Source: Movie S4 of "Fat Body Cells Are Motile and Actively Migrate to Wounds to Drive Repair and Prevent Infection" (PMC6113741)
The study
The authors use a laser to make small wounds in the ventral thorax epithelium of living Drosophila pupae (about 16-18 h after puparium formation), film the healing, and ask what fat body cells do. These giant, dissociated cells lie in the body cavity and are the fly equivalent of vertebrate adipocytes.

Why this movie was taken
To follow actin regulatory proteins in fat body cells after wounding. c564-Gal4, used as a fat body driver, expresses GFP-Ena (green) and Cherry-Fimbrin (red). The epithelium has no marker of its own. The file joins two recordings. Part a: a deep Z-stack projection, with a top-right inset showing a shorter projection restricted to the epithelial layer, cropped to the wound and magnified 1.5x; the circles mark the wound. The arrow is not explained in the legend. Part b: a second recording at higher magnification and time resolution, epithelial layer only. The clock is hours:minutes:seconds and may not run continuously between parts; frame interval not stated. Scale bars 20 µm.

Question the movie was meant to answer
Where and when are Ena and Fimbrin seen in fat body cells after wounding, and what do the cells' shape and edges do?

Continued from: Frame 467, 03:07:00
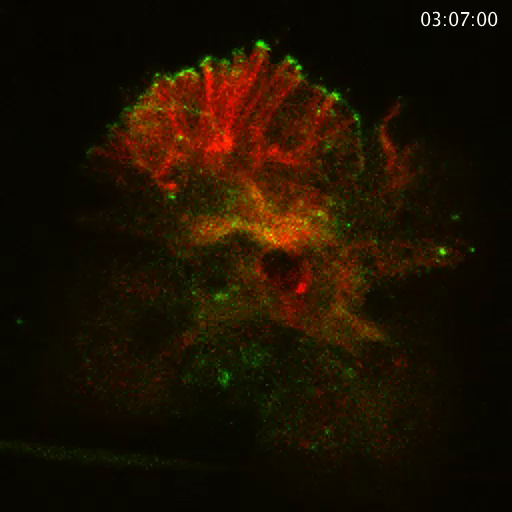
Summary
Fat body cells float free in the hemolymph, and here they reach a wound and grip nearby epithelium with transient actin-rich protrusions. In part a, a cell about 35 µm from the wound at 0:03 comes forward in steps from about 0:13, at about 2 µm/min overall, and reaches the wound margin by about 0:27. A second cell comes into view over the wound by 0:31, probably from deeper. The first cell forms a fan with a nearly continuous Ena rim by 0:39, which collapses into Fimbrin spikes by 0:42, and a larger fan partly edged by Ena at 1:02–1:17. Its Fimbrin condenses into a rosette by 1:40 and breaks up by 1:49. The cell separates by 2:06 and ends about 20 µm away, with two small Fimbrin spots left behind, one of which was there before it came.

In part b, a contact is already established at 2:04. Sheets with Ena rims and bundles with Ena tips narrow the main gap, which is filled by 2:23, when Fimbrin forms a ring at or just inside the marked wound outline. Protrusion then moves outward, with sheets and bundles interconverting, and by 3:07 it is concentrated in one radial fan while the opposite side has largely withdrawn. Ena probably sustains filament elongation at the edges while Fimbrin bundles filaments behind, as in fly macrophages, where Ena at the lamellipodium edge caps bundles that cross-linkers, including Fimbrin, hold together (PMC6432709).

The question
The movie answers this partly. Localisation is clear: in part b (2:18:20, 2:40:00, 3:07:00), Ena marks protrusion rims and bundle tips, while Fimbrin fills the ribs and the sheet behind. Timing is clear only for one cell in part a: no fat body cell in the wound at 0:03, protrusions from about 0:36, dismantling by 1:49 and separation by 2:06. Part b begins after attachment and ends before release. The cells change from rounded to lobed, then spread, and in part a round up again; their edges alternate between lamellipodia and spikes. Without an epithelial marker, sealing and closure cannot be judged. Cell number in part b is also uncertain, and the expressed fusions may not match endogenous levels.

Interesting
1. Smooth Ena rims repeatedly break into bundles, in both recordings (0:39–0:42 and 2:49–2:54), and one rib reverted to a smooth rim (2:41–2:44). Actin may switch between branched sheets and parallel bundles. I am confident of the pattern, less of the mechanism; expressing Ena may itself favour bundling, as extra Ena does in macrophages (PMC6432709). Test: image an Arp2/3 reporter with F-actin while depleting Ena or Arp2/3 in the fat body.

2. The strongest late protrusion points away from the initial gap, while the opposite flank withdraws (2:40–3:07). The cells may redistribute adhesion after covering the gap, or begin leaving. Confidence is moderate, because it is one recording. Test: mark epithelium, integrin and myosin, film until release, and deplete integrin in the fat body.

3. Of the two Fimbrin spots that stay as the part a cell departs (2:04–2:11), one matches the place of a spot present since about 0:06, so it is probably a hemocyte or debris that the cell came to cover. The other appears only as the contact breaks up and could be a torn-off fragment. Confidence is fairly high for the first and low for the second. Test: add a fat body membrane label and a separate hemocyte marker.

